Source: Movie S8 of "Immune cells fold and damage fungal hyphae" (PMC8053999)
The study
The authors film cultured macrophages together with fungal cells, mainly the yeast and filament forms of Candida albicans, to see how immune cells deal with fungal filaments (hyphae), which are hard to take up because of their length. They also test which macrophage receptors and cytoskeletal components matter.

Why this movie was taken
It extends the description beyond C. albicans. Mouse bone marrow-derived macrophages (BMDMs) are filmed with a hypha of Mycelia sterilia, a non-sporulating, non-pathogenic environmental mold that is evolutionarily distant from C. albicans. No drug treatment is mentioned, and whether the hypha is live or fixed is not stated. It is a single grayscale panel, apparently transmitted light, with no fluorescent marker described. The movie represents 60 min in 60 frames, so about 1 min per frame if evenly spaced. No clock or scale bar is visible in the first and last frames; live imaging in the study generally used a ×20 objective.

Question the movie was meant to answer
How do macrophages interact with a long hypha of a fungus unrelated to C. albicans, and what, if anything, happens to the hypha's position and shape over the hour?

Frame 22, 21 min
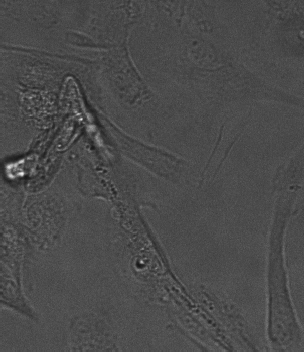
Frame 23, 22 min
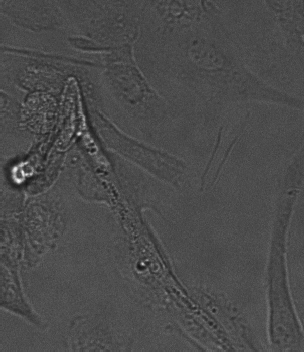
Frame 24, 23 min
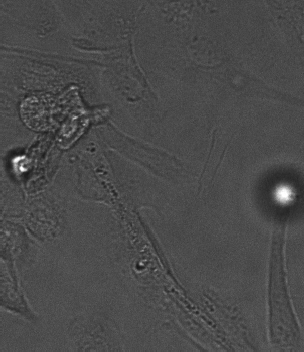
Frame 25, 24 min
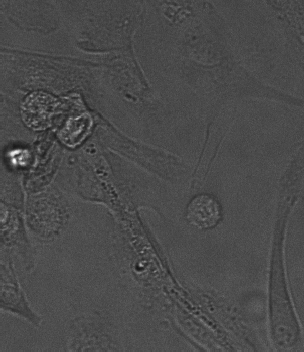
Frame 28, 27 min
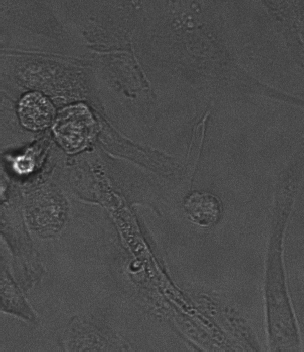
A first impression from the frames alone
One fold is not enough: the limbs are longer than the cell that appears to take them in. Seen: at 22 min the fold still has two long limbs meeting at a rounded hinge. By 23-24 min they are replaced by a compact cluster, and by 26-27 min by one rounded body. Judged by eye, each limb at 22 min is clearly longer (roughly one and a half times) than that body is wide. Nothing protrudes except a blunt process at 23 min, which is gone by 24 min. Inference: if the hypha went in, a second shortening step occurred within about 1-2 min, such as refolding, coiling, wall fracture or tipping upright. Otherwise the limb was released or hidden under neighbours. Curved internal texture at 26-27 min and a hooked loop at the apex from about 33 min are possible, unproven traces of packed filament. The slow closure of 20-22 min followed by abrupt collapse looks more like yielding or snap-through than steady pulling.

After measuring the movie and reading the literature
A folded mold thread vanishes into a macrophage
In one filmed event, a mold thread bent into a hairpin was still almost four times longer than the macrophage at its fold was wide, yet a minute later it had almost stopped sticking out; it may have bent or broken again, as the authors' Candida movies show, but whether it went inside was not tested.

The decisive tests, a z-stack and an outside-only stain through the collapse, cannot be done on this single-plane movie, so uptake is not shown. What is shown, in one of one M. sterilia event, is a mismatch in length and a rapid disappearance.

A hairpin halves the length of a long hypha, but half may still be too long for one cell. At 22 min (frame 23) the limbs measure about 83 and 98 px, while the rounded body that replaces them is about 46-50 px across. Each limb is about twice the body's width. Faint material beyond the bright tip suggests a lower bound. One frame later the outer limb's line contrast falls from 49 to 9, the level of the other hypha, and only a short, fuzzy, limb-wide stub remains, gone by frame 25. There is no sign of a splice.

If the filament went in, geometry asks for at least four straight pieces, hence two or more further bends or breaks. This inference by the first reader holds conditionally. I favour repeated kinking or collapse, about 55%, because the same study shows it for Candida: in S7 a hypha takes two sharp bends within three frames and another cell with cargo shortens about threefold, and S6 shows two fold sites on one hypha.

Several measurements go against it. Folded cargo stayed recognisable in 4 of 4 Candida events in S1, S6 and S7, but not here after about frame 28. Contrast inside the body then equals that of a neighbour, although these texture measures failed on known cargo and settle nothing. The outer limb had been swinging in depth, and a floating cell lands in the same minute. A filter search found no bright loose limb from frame 25 on, but it also missed a visible in-focus filament at frame 17. A tilted, covered or displaced limb therefore remains possible, about 28%; a retracting soft process is less likely.

Two supporting points of the first reader fall. The hooked loop is at the blunt end of the second hypha, 159-164 px from its droplet from frame 34 on and 171 px at frame 13. And the closing was not slow: 41 and 46 degrees per frame, then a pause.

The paper reports repeated folding, fracture and complete uptake for Candida, and for M. sterilia only engulfment and folding; none of its figures shows this mold. This is an undescribed detail of the authors' own movie, a new case of a known behaviour.

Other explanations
1. Limb tilted upright, covered by neighbours, or released out of focus (about 28%). For: outer limb out of focus and swinging in depth at frames 20-22, fuzzy stub, a floating cell lands in that interval, no cargo recognised later; the matched filter is blind to low-contrast or covered filament. Against: apex and inner limb shorten too; maximum brightness at the site falls from 117 (frame 23) to 96 (frame 27), so no halo of an upright limb; no bright loose limb; the paired-line object at right was there before the collapse.
2. The upper filament, or its outer part, is a soft macrophage process that retracts (about 12%). For: pronged lower end, flared granular walls, both limbs and the apex shorten together, nothing remains. Against: limb width steady at frames 19-23, bright refraction like the hypha in S6, and the authors call it a folded hypha.
3. Elastic snap-through as a distinct cause (about 3%). Against: closing was fast first (41 and 46 degrees per frame) and then slowed; 1-min sampling cannot resolve it; S7 has similar one-frame bends.
4. Splice, drift or focus artefact (about 2%). Against: a check and stable surroundings.

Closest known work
Nearest: PMC8053999 (opened; source): repeated folding, fracture and fold-assisted complete uptake of Candida hyphae, the same kind of event. Left as new: the measured limb-to-cell mismatch and the second step in the single M. sterilia event.
PMC11482207 (opened, passages): fracture of internalised Candida filaments at septa; cites folding; no mold, no stepwise compaction.
PMC10581180 (opened, passages): folding percentage and angle of Candida hyphae in RAW cells with Cx43 and Arp2; no stepwise compaction.
PMC5897098 (abstract only): frustrated phagosomes on hyphae too long to take in, the contrasting outcome.
PMC11563782 (abstract only): bending stiffness of single hyphae, no macrophages.

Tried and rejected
Hooked apex loop as packed cargo: rejected, at the end of the other hypha. First droplet tracker wandered off, replaced by a restricted search. Orientation coherence for hidden filament: failed the S7 positive control. Local contrast: raised in S7 folded cargo but not in S6, so unusable as a negative. Matched filter for a loose limb: finds the bright limb at frames 18-23 but no clear hit on the visible filament at frame 17, so only a partial negative. Paired-line object at right as the released limb: present earlier. Phase-correlation drift: unreliable. Snap-through from angle: not supported.

